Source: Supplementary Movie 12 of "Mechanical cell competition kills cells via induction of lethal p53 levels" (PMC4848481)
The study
The authors mix wild-type MDCK (dog kidney epithelial) cells with MDCK cells in which the polarity gene scribble is silenced by a tetracycline-inducible shRNA (scribKD), and film how the two populations fare together. Earlier work had reported that scribKD cells are lost from such mixtures but survive when grown alone.

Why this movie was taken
It tests the role of the kinase ROCK, a regulator of the cytoskeleton, by filming a mixed culture in the ROCK inhibitor Y27632 (30 µM). Single panel: transmitted-light image in grey with GFP overlaid. Wild-type cells are unlabelled; scribKD cells carry a nuclear GFP marker (green). Competition cultures were plated at about 1 scribKD to 10 wild-type cells and imaged with a 10x air objective. The printed clock runs from 2 to 92 hours over 31 frames, about 3 h apart; what time zero refers to is not stated. No scale bar is printed.

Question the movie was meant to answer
What happens to the number, arrangement and survival of the green scribKD cells among wild-type cells over time when ROCK is inhibited?

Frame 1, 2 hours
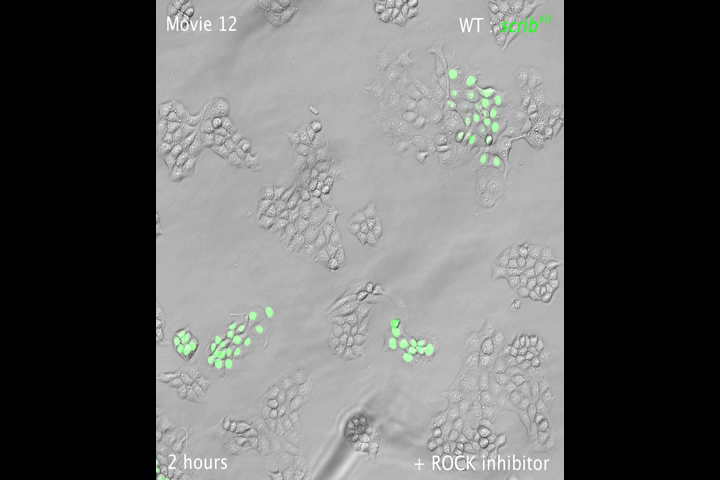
Two populations of MDCK kidney epithelial cells share this dish, and they differ in Scribble, a scaffold protein that helps define basolateral identity and supports cell-cell adhesion. Earlier work showed that scribKD cells survive alone but are lost among wild-type cells, so their fate depends on their neighbours. ROCK promotes actomyosin contractility, largely by raising myosin light-chain phosphorylation, and thereby helps cells pull, round up and resist or transmit compression. Blocking it asks whether the loss of scribKD cells requires this pathway, though Y27632 acts on both genotypes and so cannot say in which one ROCK matters.

At 2 hours the cells form separate islands with much bare substrate between them, so crowding is confined to within islands. Roughly 60 scribKD nuclei sit in a few clusters, probably descended from small founder groups. Only the upper-right group clearly adjoins wild-type cells within a shared island; the lower clusters are largely free of wild-type contact, so competition has barely had a chance to begin there. Several cells of both genotypes spread thinly or trail long processes, consistent with weakened contractility and poor tail retraction. Most scribKD nuclei look intact; one rounded, GFP-filled cell could be dividing or dying.

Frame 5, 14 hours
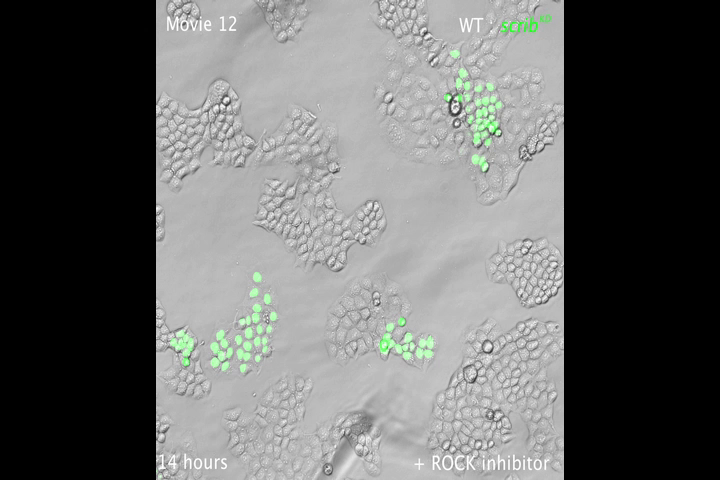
Both populations are proliferating and spreading, and in three places scribKD cells now share borders with wild-type cells. ScribKD nuclei rise from about 60 to roughly 85-90, so ROCK inhibition has not stopped division, and no net loss has begun. The middle wild-type island spreads onto its scribKD neighbours, touching them by 8 hours, and the small left cluster becomes wedged between wild-type islands.

In the upper-right group, scribKD nuclei draw together by 5-8 hours and stay tightly packed as they multiply, whereas the cluster without wild-type contact spreads out. Compaction may therefore need wild-type neighbours and can apparently proceed with ROCK inhibited, though local division also adds density.

Death looks sporadic: fragments in the wild-type-free cluster at 11 hours suggest one dying cell. The rounded GFP-filled cell noted at 2 hours apparently stays round throughout, too long for normal mitosis, so it is probably dying or arrested. A second has appeared at the wild-type border.

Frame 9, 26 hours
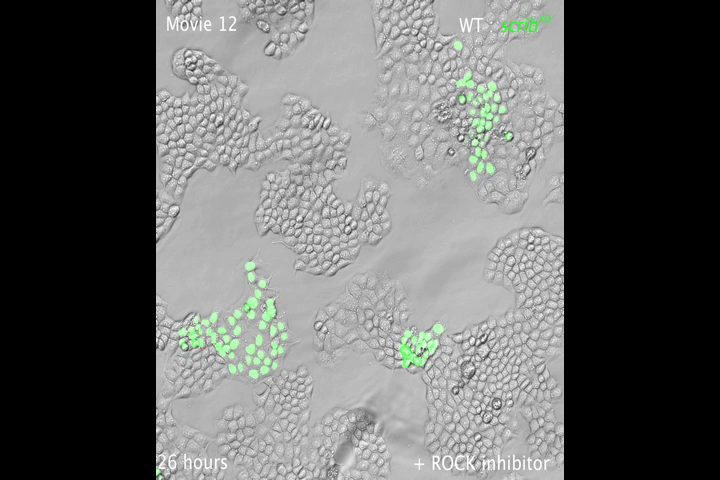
The two settings are now diverging. Where scribKD cells have open substrate they keep multiplying: the large left cluster meets its small neighbour by about 23 hours, and together they rise from roughly 40 nuclei to nearly 60, still mostly well spread. The long-surrounded upper-right group stays near 35-40, so crowding may be slowing division, or deaths may be offsetting it.

The middle cluster offers a sharper test. It extended outward at 14 hours, but by 23-26 hours the spreading wild-type sheet reaches its free side and it packs into a compact mass, its outline shrinking by about a quarter while its GFP area grows slightly. This strengthens the link between wild-type contact and compaction, and shows that compaction can proceed despite Y27632. Growth of both populations into a closing gap could contribute.

Some cells do die. The cell rounded beside the middle cluster since 2 hours loses its GFP between 14 and 17 hours and leaves a grainy remnant. The second rounded cell, at the wild-type border, stays round throughout and has similar neighbours by 26 hours, too long for mitosis. Contact is not promptly lethal, however: one scribKD cell, separated from the upper-right group among wild-type cells, keeps an intact nucleus, and overall scribKD number still rises.

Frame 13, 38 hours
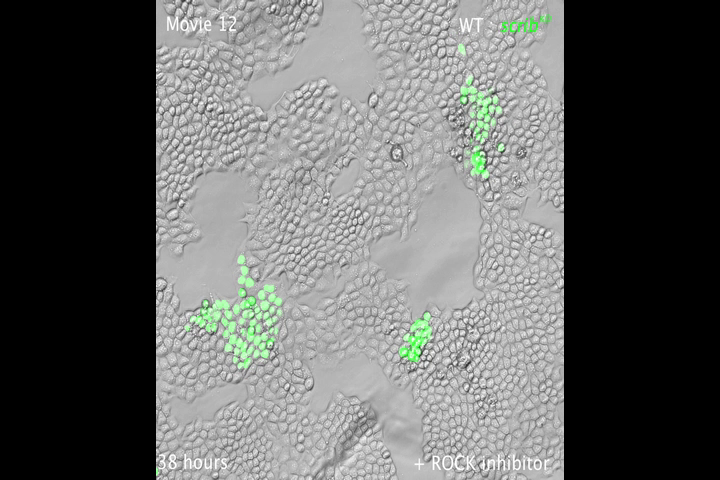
Wild-type sheets now close around all the scribKD clusters, and the large left cluster, until now the best-spread group, begins to pack. Wild-type processes reach its open flank by about 32 hours and form a continuous border by 35-38 hours. Its nuclei then sit closer together within a smaller area, while the few cells still facing bare substrate remain loosely spaced. Its count also rises to roughly 75, so proliferation and the loss of room to spread both contribute, and compression by wild-type cells is not proven.

The middle cluster narrows into a column between advancing sheets, and the lower upper-right group tightens with overlapping nuclei, which may be stacking but makes counts there uncertain. ROCK activity at untreated levels thus seems unnecessary for compaction.

Rounded, GFP-filled cells fall into two kinds. Those in the large left cluster change position between frames and could be mitotic or dying. Those at the lower end of the middle cluster and on both flanks of the upper-right group stay in place, some of them since before 26 hours. That is far too long for division, so they are probably dying or already squeezed out and resting on the sheet. The isolated scribKD cell remains intact, and no net loss is evident.

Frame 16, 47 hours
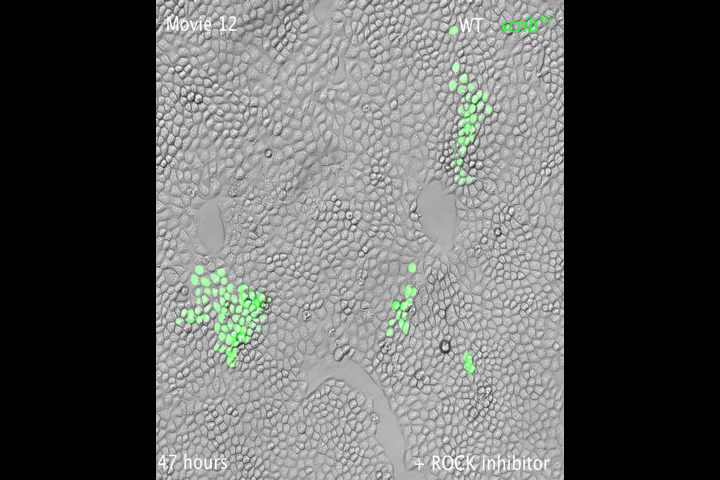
The first clear local losses of scribKD cells now appear, as sudden detachment rather than gradual attrition. Between 38 and 41 hours the middle cluster falls from about 25 crowded nuclei to roughly 14, and the overlapping mound at the lower end of the upper-right group disappears, along with the long-rounded cells on its flanks. In the same interval the field jumps sideways and debris fixed in place since early in the movie vanishes. A medium change or similar handling therefore probably washed off cells that were already rounded or mounded, and this cannot be scored as competitive killing. One rounded, GFP-filled clump, like the cells that had sat on the middle cluster, turns up among wild-type cells and stays there. A single rounded cell lands at the edge of a gap but has lost its GFP by 47 hours.

The wild-type sheet meanwhile becomes almost confluent, bare substrate shrinking from about 13% of the field at 38 hours to about 2%. The large left cluster roughly keeps its number, but by 47 hours its nuclei overlap along the wild-type border and at its lower tip, while those near the remaining gap stay larger and well spaced. Compaction thus continues under Y27632. The isolated scribKD cell remains intact.

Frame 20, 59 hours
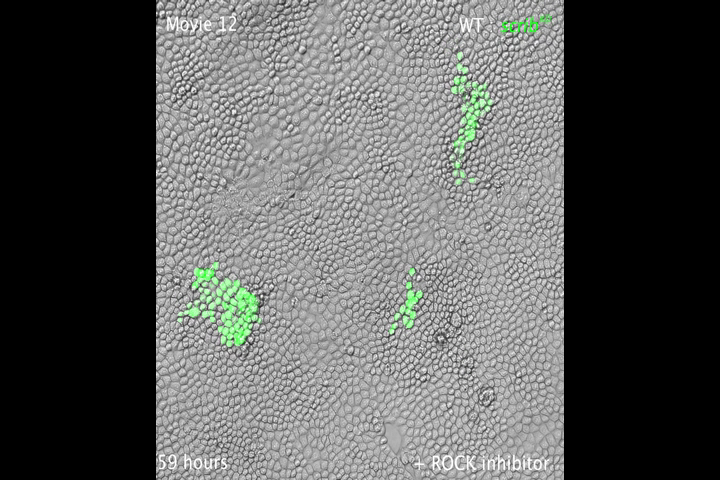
The large left scribKD cluster has lost its last free edge and its remaining spread zone packs. Wild-type cells had already slipped between it and the gap above by about 47 hours. By 50 hours the scribKD cells there, large and well spaced at 47, are small and crowded, although the gap itself, now lined by wild-type cells, does not close until 53-56 hours. Packing therefore follows the change of neighbour and begins before the sheet seals. The cluster's lower tip disappears by 50 hours, so the group occupies less area with roughly similar or slightly fewer nuclei. Wild-type cells also become smaller and denser, so general crowding contributes.

Detached scribKD cells fare worse. The displaced clump, rounded since it arrived, persists to 53 hours but is gone by 56. The long-intact lone cell above the upper-right group rounds up with GFP spread through it at 53 and 56 hours, too long for an ordinary mitosis, then vanishes by 59; death or extrusion is likely, neither being directly resolved.

The middle group roughly holds its number. The upper-right group, surrounded throughout, grows from about 36 to about 45 nuclei, so full enclosure under Y27632 is compatible with division. ROCK inhibition neither prevents compaction nor protects every surrounded cell.

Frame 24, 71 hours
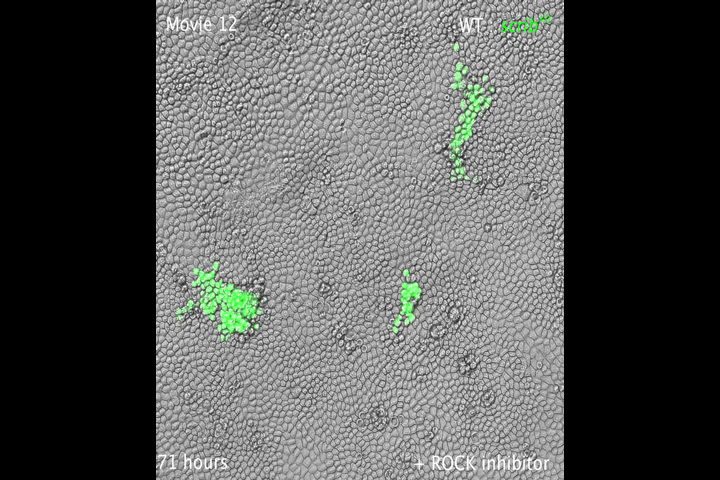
With the wild-type sheet sealing its last bare gap by about 65 hours, the scribKD cells keep compacting even though no free edge remains to lose. In the large left cluster, nuclei pile up first along the wild-type border and at the lower end by 62-65 hours. By 71 hours overlap reaches inward through most of the right half, while the knot at its upper corner loosens into separate nuclei. The cluster shrinks without obvious mass loss, though overlap prevents a reliable count. Bordering wild-type cells are also small and rounded, consistent with mutual crowding, so compression by wild-type cells remains a guess.

The middle group shortens and thickens, perhaps gaining a few cells; the upper-right group persists with smaller nuclei. Dense packing is therefore not promptly lethal under Y27632.

Wild-type cells become denser and form rounded clumps. Brief blister-like rings, such as a pair at 68 hours gone by 71, are probably domes lifted by the fluid MDCK sheets pump basally.

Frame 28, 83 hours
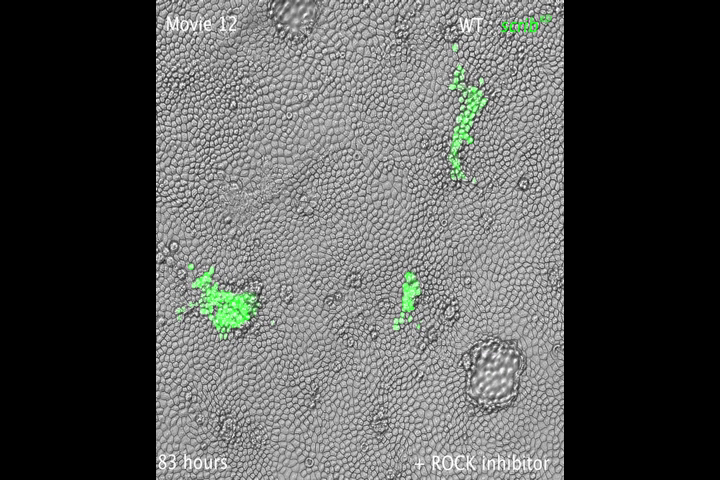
The scribKD groups keep condensing inside a sealed wild-type sheet, so twelve more hours of crowding under Y27632 produce tighter packing rather than collapse. In the large left group, the two dense lobes along the wild-type border merge into one overlapping mass by 83 hours, and its GFP area falls by about 14%. The middle group thickens into a solid column with a few stragglers, and the upper-right group narrows as side cells are drawn in or lost, though both roughly keep their GFP area.

Visible loss is confined to single cells at the margins. A rounded, GFP-filled cell at the left group's lower border sits there from 71 to 77 hours, too long for mitosis, and is gone by 80; others appear apart from the groups, probably extruding or dying. Overlap could hide deaths within the mass.

Wild-type cells raise large domes, implying working tight junctions and basal fluid pumping. Weakened contractility may exaggerate them, since Y-27632 has been reported to make epithelial domes swell and become unstable (PMC10690596). One persists from 77 hours, while another, rising from a rounded clump by 80, falls back to a clump by 83, so some clumps are probably forming or collapsed domes.

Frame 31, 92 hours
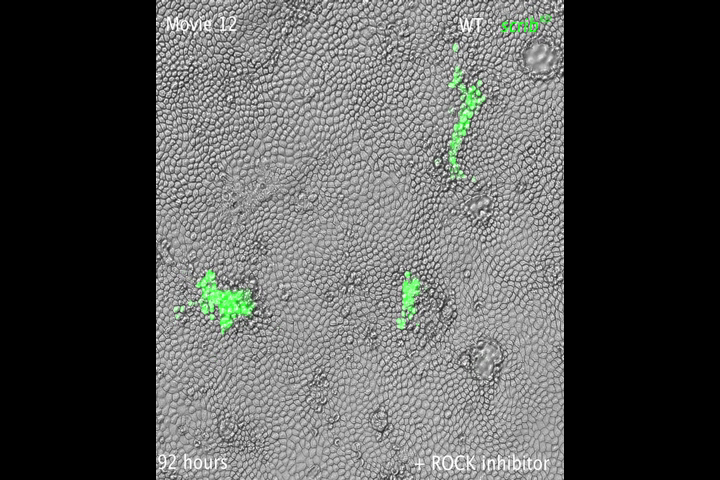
The scribKD groups end the movie condensed but not eliminated, and their losses quicken. Between 86 and 89 hours the large left group draws back sharply along its lower, wild-type-facing border and its GFP area falls by about 13%, more than in any 3-hour step since the detachment at 38-41 hours. The middle group's signal does not fall, so this is not general dimming; loss of cells is likely, though tighter overlap could contribute. One rounded GFP-filled cell lies below the left group at 86 hours and another beside it at 89; each is gone by the next frame, fitting extrusion or death. The upper-right group thins to a strand one to three nuclei wide and loses about a tenth of its GFP area, while the middle group is essentially stable.

After 92 hours, scribKD nuclei probably still outnumber the starting 60, since GFP covers about 1.5 times its initial area with smaller, overlapping nuclei. Compaction without wholesale loss suggests, as a guess, that ROCK helps turn crowding into death rather than cause crowding.

Wild-type domes keep turning over: the large one present since 77 hours has shrunk by 86, and one below the upper-right group swells between 86 and 89 hours and falls by 92. Basal fluid pumping and intermittent leakage continue.

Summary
Cell competition is a loss that depends on neighbours: scribKD cells reportedly survive alone but disappear among wild-type cells. Here both genotypes grew in Y27632, which should weaken ROCK-driven actomyosin contraction. From about 60 nuclei at 2 hours, scribKD cells multiplied while open substrate remained. Spreading wild-type sheets reached the middle group by 23-26 hours and bordered the large left group by 35-38 hours. Each scribKD group packed more tightly as wild-type cells took its free edge, and some cells rounded up and stayed round for many hours.

Abrupt losses at 38-41 hours removed mainly rounded or mounded cells while the dish was apparently handled. The upper-right group then kept growing to about 59 hours, even fully surrounded. The monolayer sealed by about 65 hours, scribKD nuclei became small and overlapping, and GFP area declined slowly, with a sharper loss from the large left group at 86-89 hours. All three main groups persisted to 92 hours. Wild-type cells raised and collapsed fluid-filled domes, so the epithelium remained physiologically active.

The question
The movie answers partly. Under Y27632, scribKD cells increase from about 60, peak in GFP area at 35 hours, and keep about 70% of that peak at 92 hours as dense groups. Compaction follows wild-type contact (26, 38 and 50 hours), so it does not visibly require normal ROCK activity. In the study's separate untreated mixture (Movie 1), scribKD groups also compact, but their GFP area falls to about 30% of its peak within 24 hours, while scribKD cells grown alone keep expanding. The contrast supports delayed or reduced elimination when ROCK is inhibited. It compares single fields with different clusters and clocks, and overlap hides nuclei and deaths here, so full rescue is not shown. Y-27632 also has effects beyond ROCK (in keratinocytes, PMC10508688), and the drug reached both genotypes.

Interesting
1. Compaction continues after the last gap closes (71-92 hours). ScribKD cells may yield more readily to crowding, or may cohere and sort from wild-type cells. I am confident of the packing, not of its cause. Measuring cell areas, tracking cells and laser-cutting the border would separate compression from cohesion.

2. Rounded scribKD cells linger for 12 hours or more before vanishing (14-38 hours), and many leave only when the dish is disturbed. ROCK inhibition may slow the clearance of doomed cells as well as their death, so persistence of GFP may overstate survival. I am confident of the lingering, not of its cause. A caspase reporter and side-view imaging would separate live, dying and extruded cells.

3. Wild-type domes swell and collapse within hours, sometimes near scribKD groups (92 hours). This suggests fluid pumping and intermittent leakage. Y-27632 is itself reported to destabilise domes and make them swell (PMC10690596), so the drug may contribute. I am fairly confident of the domes, not of any effect on competition. Ouabain or porous filters could suppress them while scribKD survival is measured.

